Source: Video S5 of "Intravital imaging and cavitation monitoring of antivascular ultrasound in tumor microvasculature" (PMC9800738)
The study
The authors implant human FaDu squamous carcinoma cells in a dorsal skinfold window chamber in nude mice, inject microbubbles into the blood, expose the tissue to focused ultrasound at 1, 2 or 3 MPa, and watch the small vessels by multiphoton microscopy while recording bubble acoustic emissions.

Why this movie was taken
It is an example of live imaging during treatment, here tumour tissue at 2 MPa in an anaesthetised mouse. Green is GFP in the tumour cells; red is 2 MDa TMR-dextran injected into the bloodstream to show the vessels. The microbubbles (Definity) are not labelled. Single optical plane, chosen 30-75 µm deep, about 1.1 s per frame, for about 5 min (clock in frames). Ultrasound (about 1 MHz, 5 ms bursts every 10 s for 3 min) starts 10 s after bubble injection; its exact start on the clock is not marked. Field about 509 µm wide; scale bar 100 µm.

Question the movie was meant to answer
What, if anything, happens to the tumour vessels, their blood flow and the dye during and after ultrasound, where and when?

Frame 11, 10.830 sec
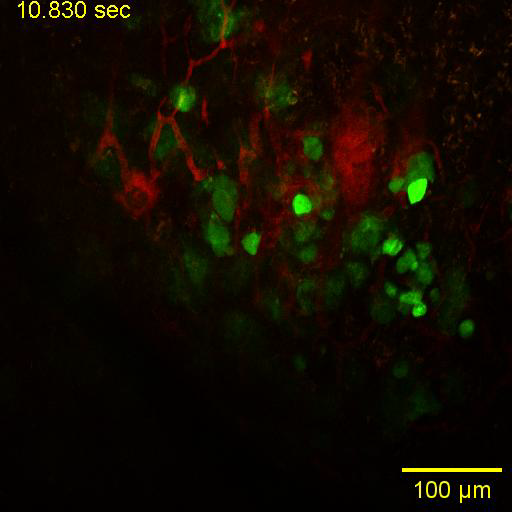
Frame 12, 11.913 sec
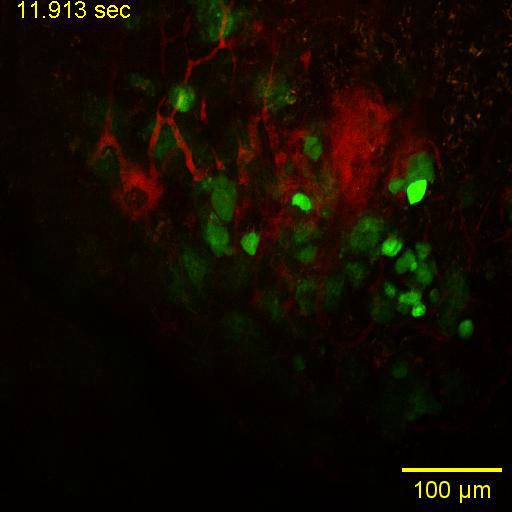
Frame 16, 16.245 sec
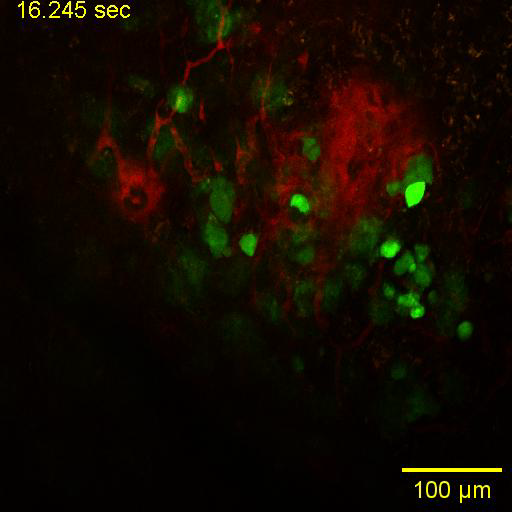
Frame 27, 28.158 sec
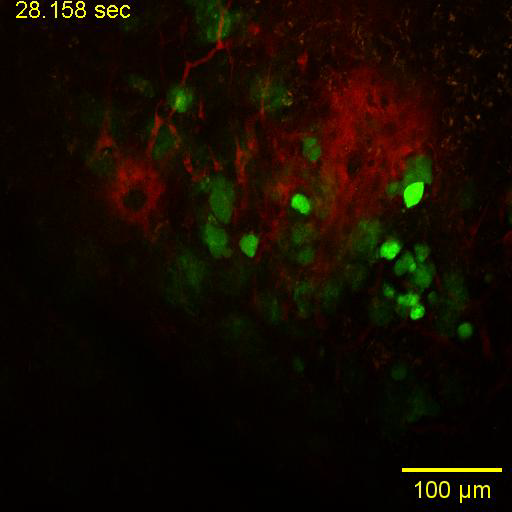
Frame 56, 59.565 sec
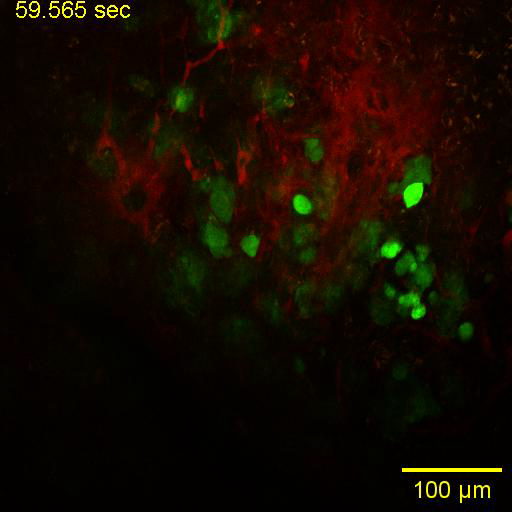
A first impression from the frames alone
A smooth dark disc about 22 µm across forms in the leak and persists to the end. A dark rounded body appears at 11.9 s. At 16 s it has a dye-filled core inside a dark rim, and by about 23.8 s it is uniformly dark. It stays put to 299 s with little change in size, and later plasma and dark columns pile against it. A rim that fills inward could be a haemostatic plug closing around a plasma jet, a ballooned junction packing with red cells, or trapped gas. Closure within about 13 s would be fast for a plug in a capillary. Gas should shrink, whereas a plug or packed cells would last.

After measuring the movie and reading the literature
Burst capillary fork becomes a round dark pocket
In one capillary fork in one tumour, the first ultrasound-timed jolt was followed within one frame (about a second) by a round pocket about three times the vessel's width, which held dye at first, turned dark over about 13 seconds (probably packed red blood cells, though no cells were labelled) and kept its size to the end of the five-minute movie.

This is one event: one disc, at one of three leak sites in one movie, and not matched by eye in five others. Cell identity, gas and depth cannot be tested in this file, and flow was not measured.

Before treatment, three limbs 7-8 µm wide met at a fork. Between 9.7 and 10.8 s the field jumped. Later jumps fall near multiples of 10 s, so this was very probably the first ultrasound burst. In that frame the fork was replaced by a round body of about 21 µm, wrapped in escaping dye. The first reader dated it one frame late and took it to form dark; it first held dye at about 70% of the previous vessel level, with a darker zone just inside the edge.

The core then dimmed to 33 grey levels by 14 s, refilled to 87 at 18 s, close to the surrounding leak, and faded to 28 by 23.8 s. The diameter rose to about 24 µm and settled at 22.8 ± 0.28 µm to the end, changing by no more than 0.9 µm at later jumps. A bright plasma column later ended at the disc and shortened towards it.

Dye entering and leaving the middle argues against gas and against an intact cell merely outlined; near-full size in the first frame argues against a plug growing inwards. The best fit is a blood space opened at the fork, either a ballooned lumen or a contained tear, losing plasma and packing with red cells. That mechanism is inferred. Several results sit awkwardly with it: the core re-brightened after darkening, which a focus shift could also produce; the disc did not expand as published haematomas do; it narrowed about 6% while darkening; and dye stayed in the lower limb and reappeared in the right limb by the last frame, so complete blockage is not shown.

The paper reports disruption at bifurcations, rare red-cell occlusions and, in Video S6, local dilation with likely bubble explosion; its legend for this movie does not mention the disc. Laser-made brain microbleeds show a dense red-cell core in a plasma halo, and are the nearest known result. Lodged 18 µm bubbles are the look-alike to exclude.

The observation stands. Of the reader's three readings, a junction packing with red cells is favoured but not proven: a single new case of a known kind. Labelled red cells and platelets, reflectance imaging and a depth stack would settle it.

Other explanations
1. PLATELET/FIBRIN PLUG CLOSING ROUND A JET (about 10%). For: dark rim then dark centre; stable. Against: outer size was set within one frame, and the core brightened again at 15-18 s instead of closing steadily. Platelets sealing the wall cannot be tested here.
2. TRAPPED GAS (about 7%). For: round, smooth, dye-free late; an 18 µm lodged bubble with leak at a tumour branch point is published (PMC10887035); constant size does not exclude a slowly dissolving fluorocarbon, and 5 ms pulsation would be invisible at 1.08 s per frame. Against: dye inside at up to leak brightness in frames 15-19, and size and position survive later bursts. Reflectance or harmonic imaging was not available.
3. PRE-EXISTING UNLABELLED CELL OUTLINED BY DYE (about 4%). For: such outlines probably explain other holes in the large leak. Against: it sits on the former lumen, tissue moved only 2-3 px, and dye enters and leaves its middle.
4. LARGER VESSEL SHIFTED INTO PLANE, END-ON (about 4%). Lateral shift was small; depth shift cannot be measured, so not excluded.
5. DRIFT/CODEC/DISPLAY ARTEFACT: not supported by the size, registration and persistence checks.

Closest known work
NEAREST, PMC3197572 (opened): laser rupture of brain arterioles under two-photon imaging gives a dense dark red-cell core in a dextran plasma halo; red-cell bleeding half-time 0.66 s, plasma about 25 times longer, read as a possibly porous clot. Same: dark core, plasma halo, early arrest. Different: core about 78 µm within 3 s and about 100 µm later, target vessel keeps flowing. Left as new: one tumour-capillary fork, ultrasound, near-final size in the first frame, and a dye-dark-dye-dark sequence before settling.
PMC10945333 (opened): high-speed chick-membrane imaging; wall disruption, dilation, bubble and red-cell extravasation, occasional dark static clots at disruption sites. Same kind of events; the examples quoted are 41-94 µm vessels.
PMC10887035 (opened): lodged 18 µm bubble at a tumour branch point for about 50 s with leak. Look-alike; gas, moves on, precedes the leak.
PMC9800738 (source, opened): pieces reported, this body not described in what I read.
PMC3125214: search hit only, not opened.

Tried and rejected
Drift as the cause (2-3 px at the burst only). Steady gas-like shrinkage (none). Rim closing steadily inwards (core fell, rose and fell). GFP tumour cell (green profile nearly flat, about 7-14). Other discs in this movie: one non-round hole in the large leak; in the late leak an irregular dark patch appears from about frame 132 and is partly refilled by frame 277, seen by eye in a check and not measured. Other movies: no match by eye in 5.
NOT DONE: detector on other movies, flow speed in the limbs, depth or label tests (the last two impossible here).

